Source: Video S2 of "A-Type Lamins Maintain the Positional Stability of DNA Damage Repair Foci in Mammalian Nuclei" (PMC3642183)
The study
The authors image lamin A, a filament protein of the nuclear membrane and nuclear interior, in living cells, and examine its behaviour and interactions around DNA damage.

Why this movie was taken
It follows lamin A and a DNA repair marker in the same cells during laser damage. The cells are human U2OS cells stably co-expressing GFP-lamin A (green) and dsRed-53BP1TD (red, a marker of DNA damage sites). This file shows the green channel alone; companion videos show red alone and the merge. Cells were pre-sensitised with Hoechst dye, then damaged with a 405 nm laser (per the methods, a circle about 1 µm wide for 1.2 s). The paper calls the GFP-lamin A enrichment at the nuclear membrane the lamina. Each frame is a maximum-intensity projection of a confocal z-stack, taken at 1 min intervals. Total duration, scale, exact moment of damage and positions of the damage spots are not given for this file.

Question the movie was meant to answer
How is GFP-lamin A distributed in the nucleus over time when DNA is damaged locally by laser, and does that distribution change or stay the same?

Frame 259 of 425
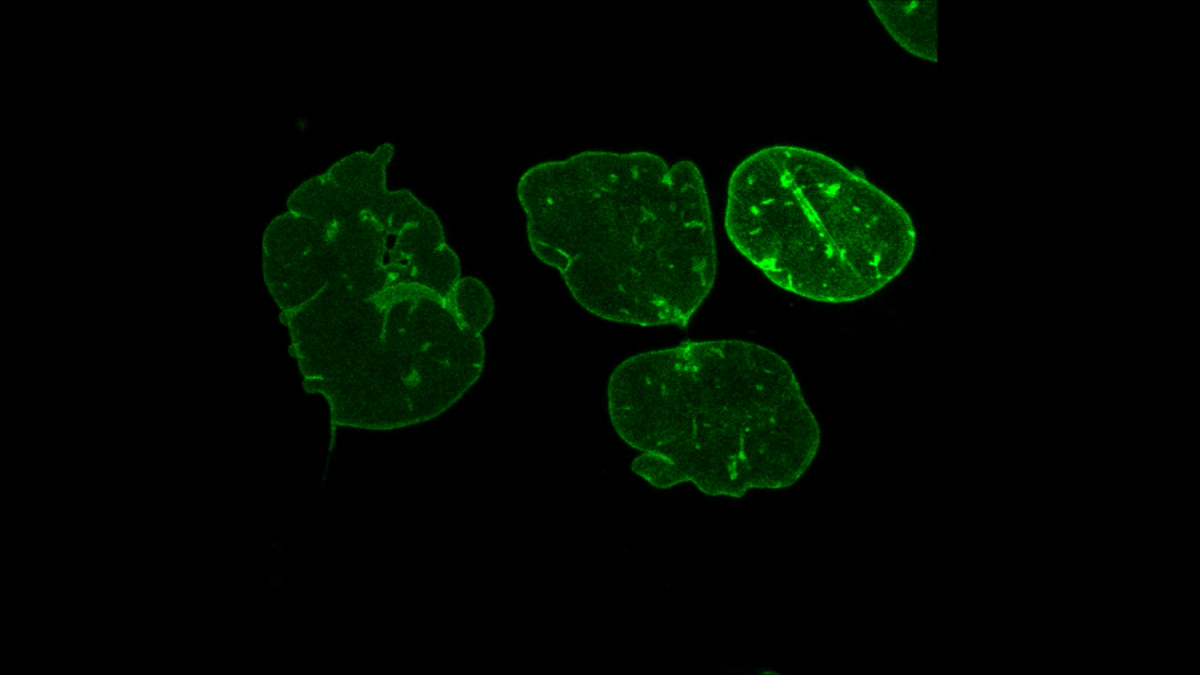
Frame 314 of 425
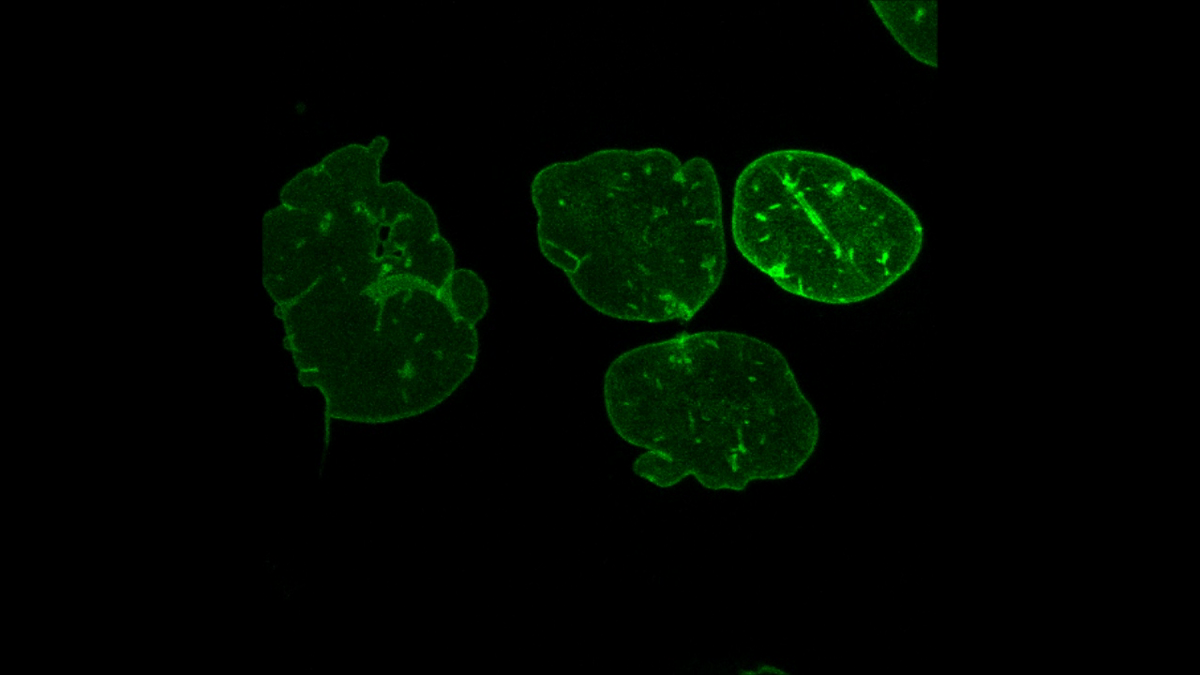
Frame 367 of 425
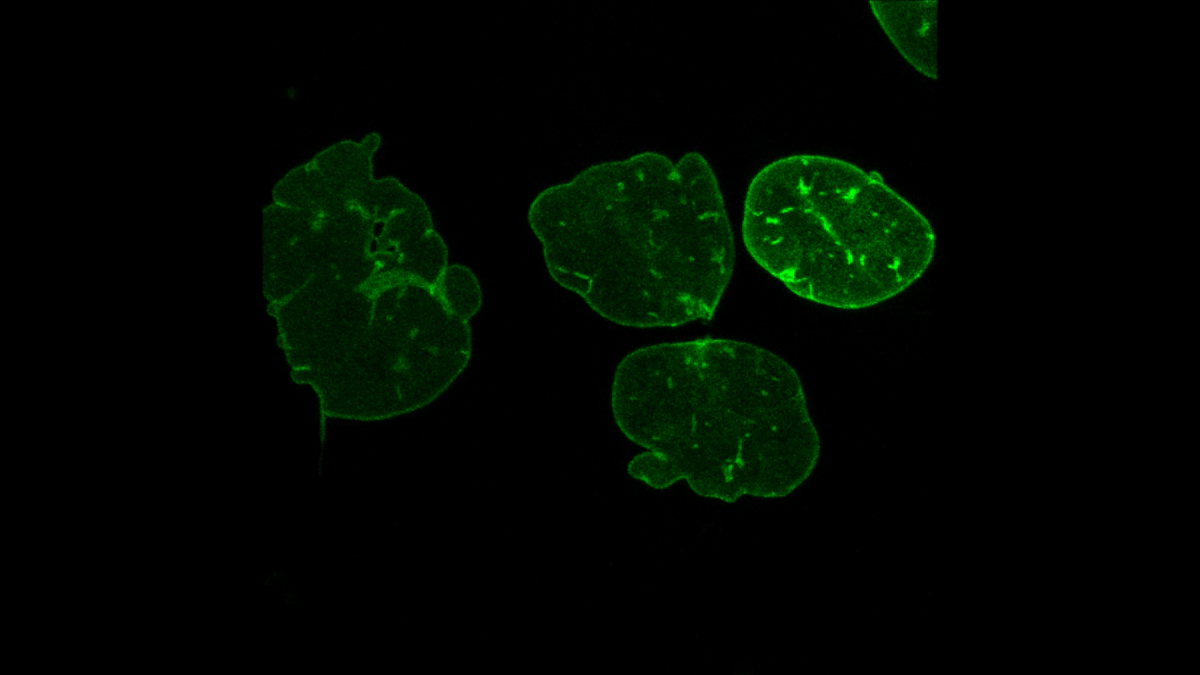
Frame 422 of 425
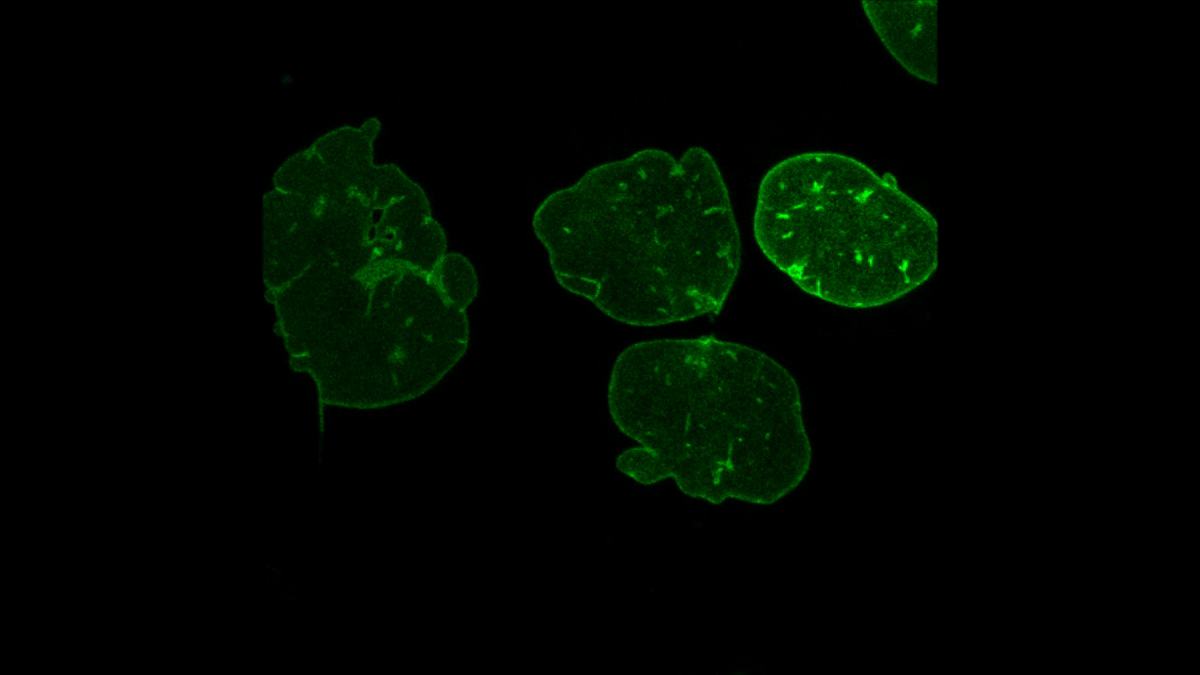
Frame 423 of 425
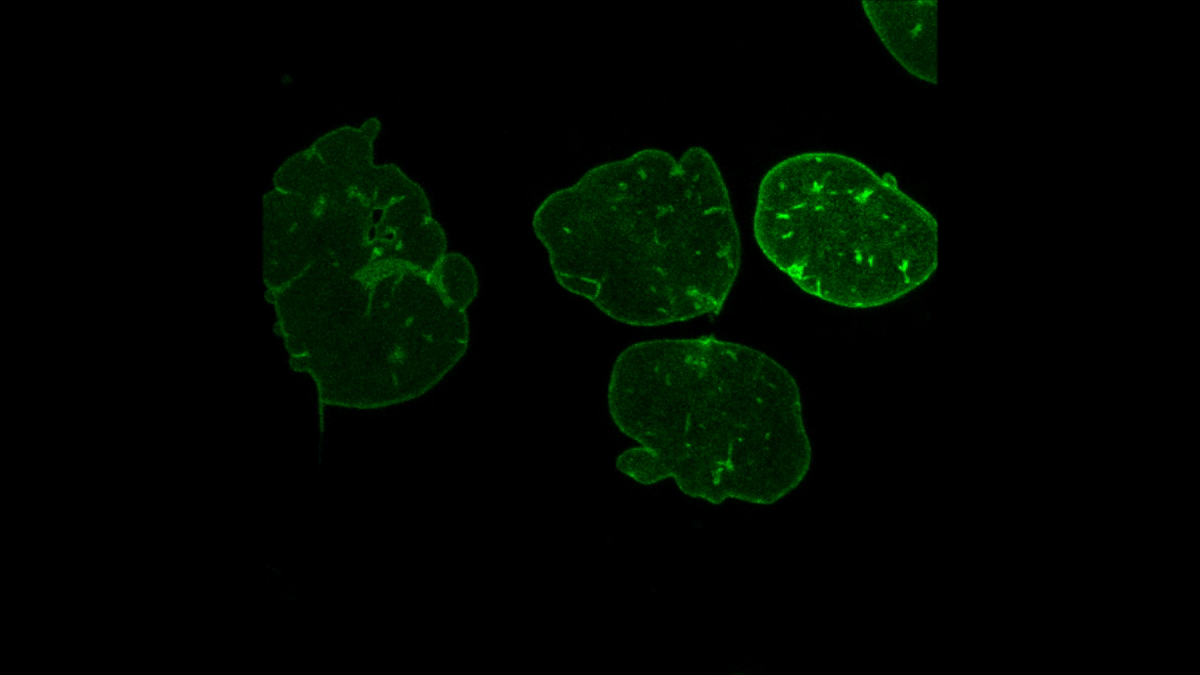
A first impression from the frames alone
A long lamina fold forms within about a minute, lasts about 38 min, then vanishes and leaves the flanking lamin structures in place. Seen: a faint streak at frame 230 has become a long straight fold with two bright edges by frame 242. The edges draw toward one line by frames 314-326. The fold weakens and recovers along the same line, is still present at frame 386, and is essentially gone at frame 398. The rim, branched patch and rods persist throughout. Established: lamina is a stiff elastic meshwork, and nuclei with excess envelope can wrinkle. Inference: this looks like a snap-type buckle pinned between two stiff structures, a two-state mechanical switch rather than lamin assembly and disassembly. Abrupt onset and loss, long life and recovery along one line separate it from the 1-2 min wrinkles seen elsewhere. It occurs in only one of the four damaged nuclei, the one probably expressing the most GFP-lamin A, so damage, overexpression and cytoskeletal load are all open causes.

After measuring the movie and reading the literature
A nuclear surface fold appears, lasts, then vanishes
In one of four laser-damaged human cells in a movie, a straight crease about 7 µm long in the lamin layer of the nucleus sharpened over about a minute, stayed for roughly 38 minutes and then disappeared within about a minute.

The nuclear lamina is a thin elastic shell and can crease when there is more of it than the nucleus needs. Cause could not be tested here: there is no z-stack, membrane or cytoskeletal marker, photobleaching of the line, or undamaged control. What can be tested is whether the crease is real.

It is, as one event in 1 of 4 laser-damaged nuclei. After removing encoder repeats, 99 one-minute images remain. In the registered nucleus, brightness along the line relative to its flanks averaged 1.09, crept to 1.36 over 4-5 min, then went from 1.64 to 2.40 in one minute. It stayed raised, with a dip and recovery, for about 38 min and fell from 1.59 to 1.15 in one minute. The lamin patch and rods persisted. Onset is not a focus change: other nuclei showed no step. Loss is less clean. It overlaps a field-wide rise of about 13%, though the fold stayed absent once the field had fallen back.

Fig. 1B at 60 min shows the line in the z-stack panel but not in the green slice. From this single time point I infer a shallow fold on the upper or lower face. Two close edges early on fit that, but are near the optical limit. In Video S4, 1 of 1 other lamin movies, a ridge is clear, goes, then returns more weakly on the same line. Transient lamina ridges are therefore seen in 2 of 5 damaged nuclei, but the long, abrupt form in only 1 of 5.

The pinned snap-switch is not supported. There is a precursor, sampling is too slow, the ridge drifts sideways, its strength changes two-fold, and a faint part passes beyond the rods. Projected area fell about 3% around onset but did not rebound at loss, and shrinkage ran along the fold rather than across it. Slack envelope alone does not explain direction or release; a cytoskeletal load is possible and untested.

The merge adds one lead: the fold's axis passes about 0.4-0.5 µm from the laser focus, with another 53BP1 focus near its other end. Against a causal link, it is 1 of 4 irradiated nuclei, appears about 54 min in, vanishes while the focus persists, and the axis was chosen afterwards.

The authors show the line in one panel; I found no comment on it. Reversible wrinkles are already described live in the nearest paper I opened (PMC13650492), and envelope deformation after damage elsewhere. What remains new is the time course of one fold. Modest interest.

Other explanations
Cytoskeletal bundle pressing a groove: about 35% as the driver of the wrinkle (overlaps the main reading, does not compete with it); for: straight, drifts, released abruptly; against: nothing direct; untestable here.
Lamin rod or sheet assembled then removed: about 10%; for: a mobile lamin pool exists; against: double edge, one-minute loss; FRAP missing.
Focus or z-range shift: about 8%; for: field-wide rise of about 13% at loss; against: no step at onset, fold stays absent once the field is back, no correlation over 54-91.
Fold or tubule set by the repair focus: about 6%; for: axis 2.5-3.6 px (about 0.4-0.5 µm) from the laser-focus centre, second 53BP1 focus near the other end; against: 1 of 4 irradiated nuclei, about 54 min delay, fold lost while focus persists, axis chosen after the fact.
GFP-lamin A overexpression: possible contributor (brightest nucleus), n = 1, untested.
Light damage from repeated imaging: open, no control.
These are not exclusive, so they do not sum to one.

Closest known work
Nearest, PMC13650492 (opened, passages): live lamin B1 imaging of wrinkles that appear and vanish as nuclear geometry changes; a supplement title says DNA damage does not induce acute wrinkling. Same: reversible lamina folds. Differs: MCF10A/RPE1, lamin B1, crowding or rounding. Left as new: only the detailed time course of one fold in a damaged U2OS nucleus and its position beside a repair focus.
PMC12174318 (opened, passages): envelope invaginations linked to microtubules and break mobility in BRCA1-deficient MEFs; scored in fixed cells, drug damage.
PMC13751303 (opened, passages): microtubule-driven transient nuclear outline fluctuations after DNA damage; outline changes, not a lamin crease, in what I read.
PMC10308086 and PMC9243388 (listings only): excess lamina area sets nuclear shape; tubules versus simple folds.

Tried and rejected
Focus drift: rejected for onset, unlikely but not excluded for loss. Frame repeats inflating duration: corrected, 38 min stands. Area rebound at loss: not found. Automatic line filter on other nuclei: no useful test, since static rods and edges dominated, crops clipped nuclei and the first run was misplaced; absence there is by eye. First S4 line filter stuck at its search-window edge, replaced by a fixed-line trace. Scripts in checks failed. First segmentation merged touching nuclei in late images and was not used.

